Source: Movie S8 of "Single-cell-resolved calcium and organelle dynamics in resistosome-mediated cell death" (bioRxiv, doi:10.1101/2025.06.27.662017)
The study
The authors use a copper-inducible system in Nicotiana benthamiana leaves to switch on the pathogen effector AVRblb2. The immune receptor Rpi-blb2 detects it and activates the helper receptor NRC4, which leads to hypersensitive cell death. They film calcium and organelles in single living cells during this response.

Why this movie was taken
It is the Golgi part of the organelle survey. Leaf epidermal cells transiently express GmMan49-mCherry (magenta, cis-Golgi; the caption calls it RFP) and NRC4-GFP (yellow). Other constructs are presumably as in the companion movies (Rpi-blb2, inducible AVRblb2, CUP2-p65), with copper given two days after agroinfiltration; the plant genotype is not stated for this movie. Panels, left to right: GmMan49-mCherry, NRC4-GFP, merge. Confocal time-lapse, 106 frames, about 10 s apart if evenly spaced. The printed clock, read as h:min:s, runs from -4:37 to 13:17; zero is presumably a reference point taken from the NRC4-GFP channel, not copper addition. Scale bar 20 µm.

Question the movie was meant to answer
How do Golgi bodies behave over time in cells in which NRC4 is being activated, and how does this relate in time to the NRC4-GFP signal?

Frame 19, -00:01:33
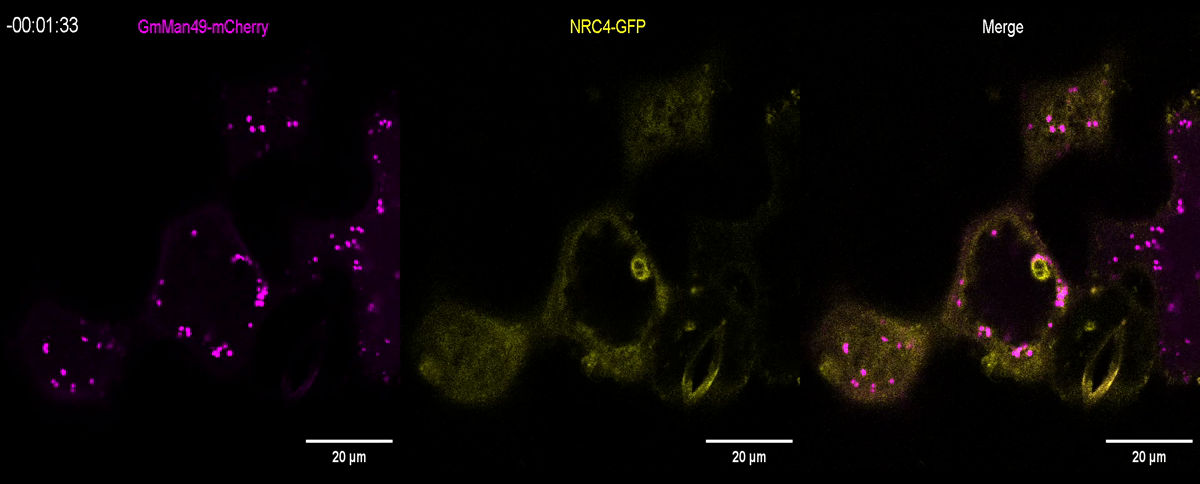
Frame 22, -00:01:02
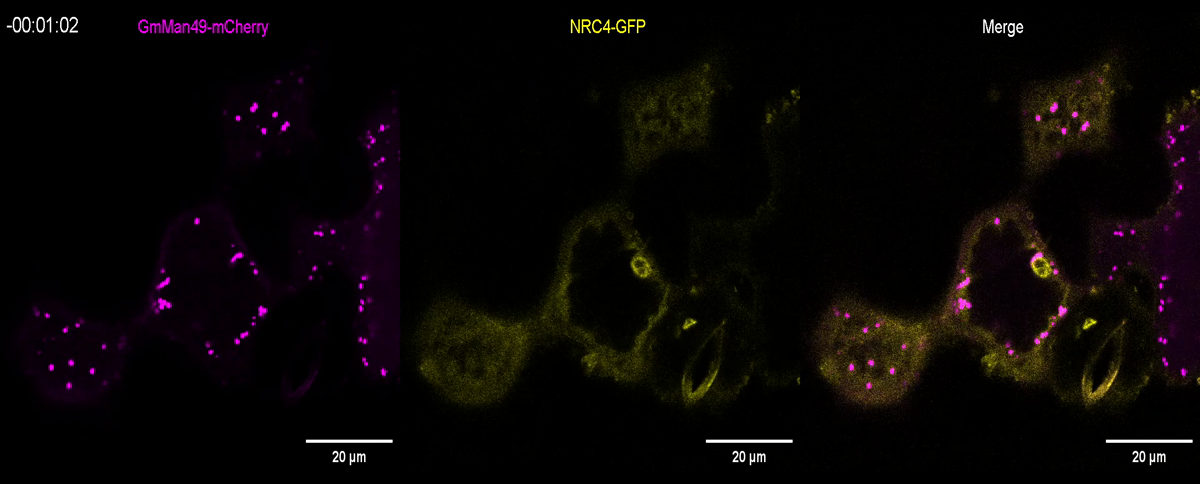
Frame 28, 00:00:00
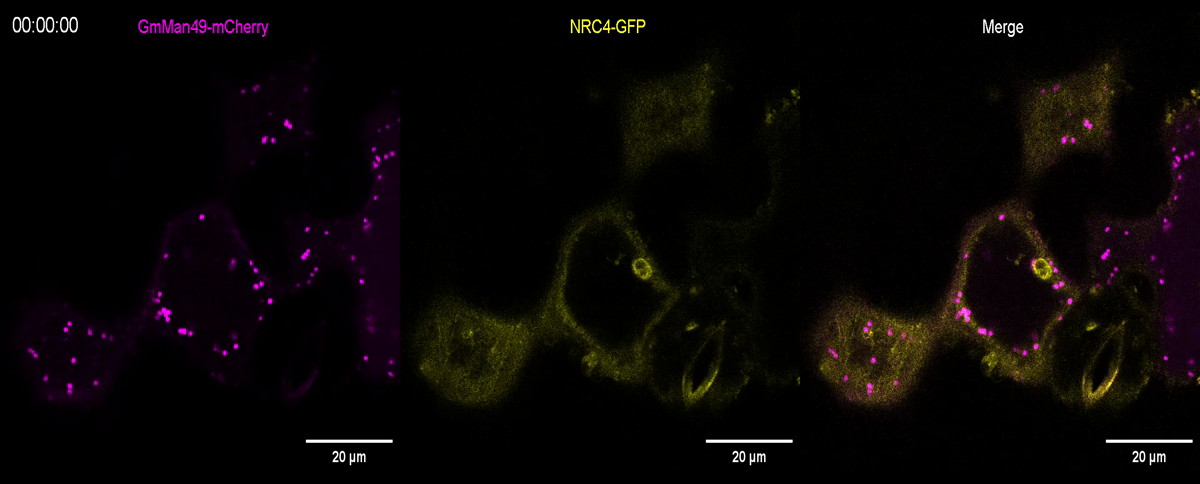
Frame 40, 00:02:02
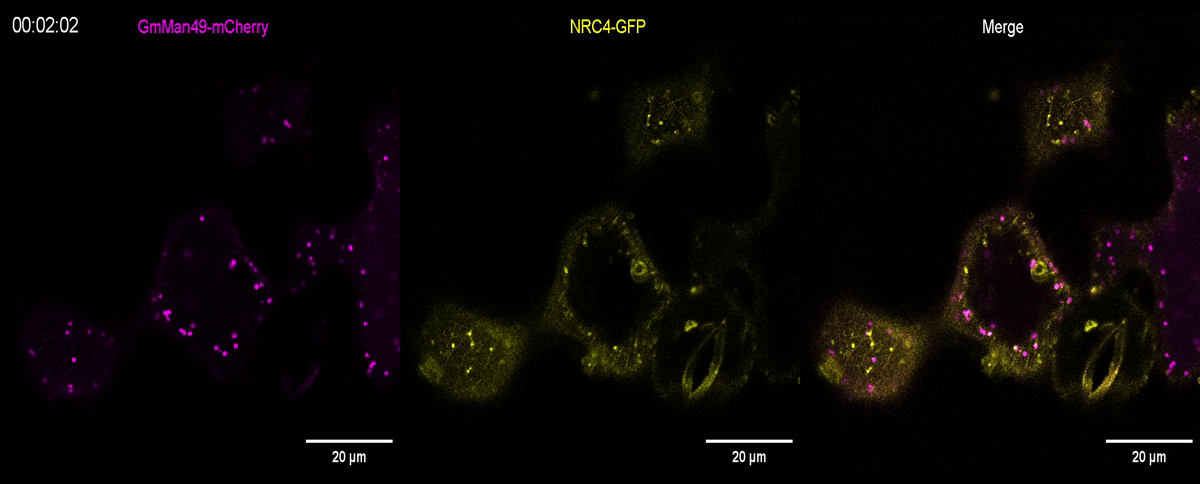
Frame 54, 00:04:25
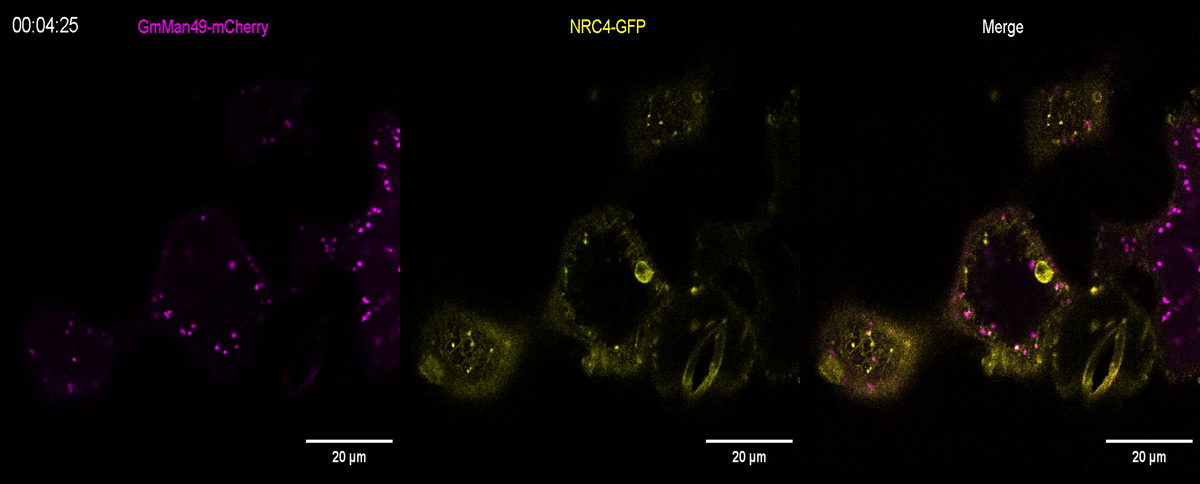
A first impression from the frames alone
NRC4-GFP forms parallel filaments that stay fixed, and one becomes a row of beads. Seen: faint parallel NRC4 filaments appear in the left-hand cell from about -0:20, before its puncta; short parallel streaks follow in the central cell; an upper-cell filament about 7 µm long at 0:51 turns into beads by 1:32. The background mentions no filamentous NRC4. Inference: NRC4 may bind a pre-existing linear scaffold and condense along it. Parallel order and persistence after transport failure would suit cortical microtubules, membrane folds or ER-plasma membrane contacts better than intact actin cables.

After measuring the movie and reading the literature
Immune-receptor lines stay fixed; one turns beaded
In all three dying leaf cells examined, the immune receptor NRC4 forms straight lines that stay in place, and one of them sharpens into bright beads; the paper already reports such fixed lines and that they arise where microtubules had been, so only the beading and a hint about which microtubules last longest are additions.

The tests that would settle a scaffold, microtubule drugs or a binding assay, cannot be run on these movies, and Movie S8 has no microtubule marker. What follows is position and timing, not cause.

In Movie S8, NRC4 forms straight lines in 3 of 3 cells and they hold their place for minutes. In the left cell one traced line rises from -1.4 +/- 2.2 to 18.5 at frame 26, two frames (about 20 s) before the first spot. I first took this as a rule. It is not: a blind detector gave line and spot onsets of 29/28, 35/33, 30/30 and none/34 in four regions. Lines-first stands for one filament only, though Fig. 4A does show lines at 0 min.

In the upper cell one line brightens from frame 32 and is beaded by frames 36-38; variation along it climbs from about 0.2 to 0.68 while control lines do not change. Its total signal rises about fourfold as the beads form, and the gaps fade only later. Material is therefore gained from outside the traced line, not just moved along it. Whether it comes from cytosol or membrane is untested.

The paper already reports fixed wild-type filaments, their absence in the 3A mutant, and their appearance where microtubules had been. My measurements agree in one cell: in S13 NRC4 follows the earlier microtubule map at r 0.29-0.37, null maximum 0.14. Against this, the second microtubule movie, S12, shows no clear filaments and no such rise, and texture in S11 also correlates with earlier actin. One traced S11 filament, however, grows as the actin on it falls. Membrane contacts along former microtubules remain open. The reader's microtubule reading is partly supported, and the scaffold is barely 'pre-existing' by then: microtubules vanish within a frame or two of NRC4's arrival.

One result goes beyond the paper. In S13 the microtubules that gain NRC4 fade last: partial r 0.27 at frame 22, null maximum 0.12, with 16 of 17 image blocks positive after matching brightness and removing bleed-through. It is a single cell, and NRC4 could be stabilising microtubules or simply favouring stable bundles.

Nearest opened work outside the source is metacaspase 5 beading on nucleus-associated microtubules, a different protein. Next test: oryzalin or taxol before copper, counting filaments against puncta, with tubulin labelled directly. Verdict: real; lines and microtubule link already in the source; beading seen once.

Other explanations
1. ER-plasma membrane contacts or membrane folds lying along former microtubules, about 18%. It would give the same S13 overlap. Not tested: ER and plasma-membrane movies not opened.
2. Actin cables, about 9%. Against: along 1 traced S11 filament NRC4 excess rises 7.6 to 35 (frames 52-64) while LifeAct excess falls 7.5 to 4.8; most lines miss the last thick cables by eye. For: whole-region correlation r 0.15-0.35 above null, one line close to a cable, and LifeAct excess on the traced line was positive throughout, up to 18 at frame 40.
3. Scaffold-free NRC4 polymers, about 5%. Against: S13 overlap. S12 does not help either way.
4. Thin cytoplasm between organelles, about 2%. Against: fixed position, signal gain over neighbouring cytoplasm, and falling NRC4/cytosolic-mRFP correlation in Fig. S3E.
5. Channel bleed-through, about 1%. The microtubule map was recorded before NRC4 lines existed; late GFP-to-mOrange slope 0.05-0.09.

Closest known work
Nearest opened: the source preprint 10.1101/2025.06.27.662017. Same: fixed NRC4 filaments, 3A contrast, microtubule co-position. Left as new: beading of one filament, the budget, a chance-tested overlap, and the late-surviving microtubules.
PMC12310787 (opened, passages): metacaspase 5, a hypersensitive-response protein, decorates microtubules 'like beads on a string' in BY-2 cells. Differs: a protease, nucleus-associated and not cortical microtubules, bound before breakdown.
Not opened (search openings only): PMC10410763, helper NRG1 oligomers at membranes; PMC5493753, animal NLRP3 carried to the microtubule-organising centre by MARK4; PMC9975942 and PMC9975940, oligomerisation of NRC helpers. None mentions NLR filaments along cortical microtubules in the part shown.

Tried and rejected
'Lines precede puncta' as a general rule: dropped after the blind detector failed to reproduce it in all 4 S8 regions and gave no line onset in S11, where streaming inflated the baseline. First S13 correlation discarded: the mask held scale bar, guard cell and plastids; redone. Whole-region S8 anisotropy too weak to prove parallelism. Automatic NRC4 onset in S12 failed (frame 106, streaming). Elongated-object count: S3 gives 2-3 at frames 259-349, none before, none at 399; 3A gives 0 at 7 frames. Beads made only by redistribution along the line: rejected by the budget, 1 filament.

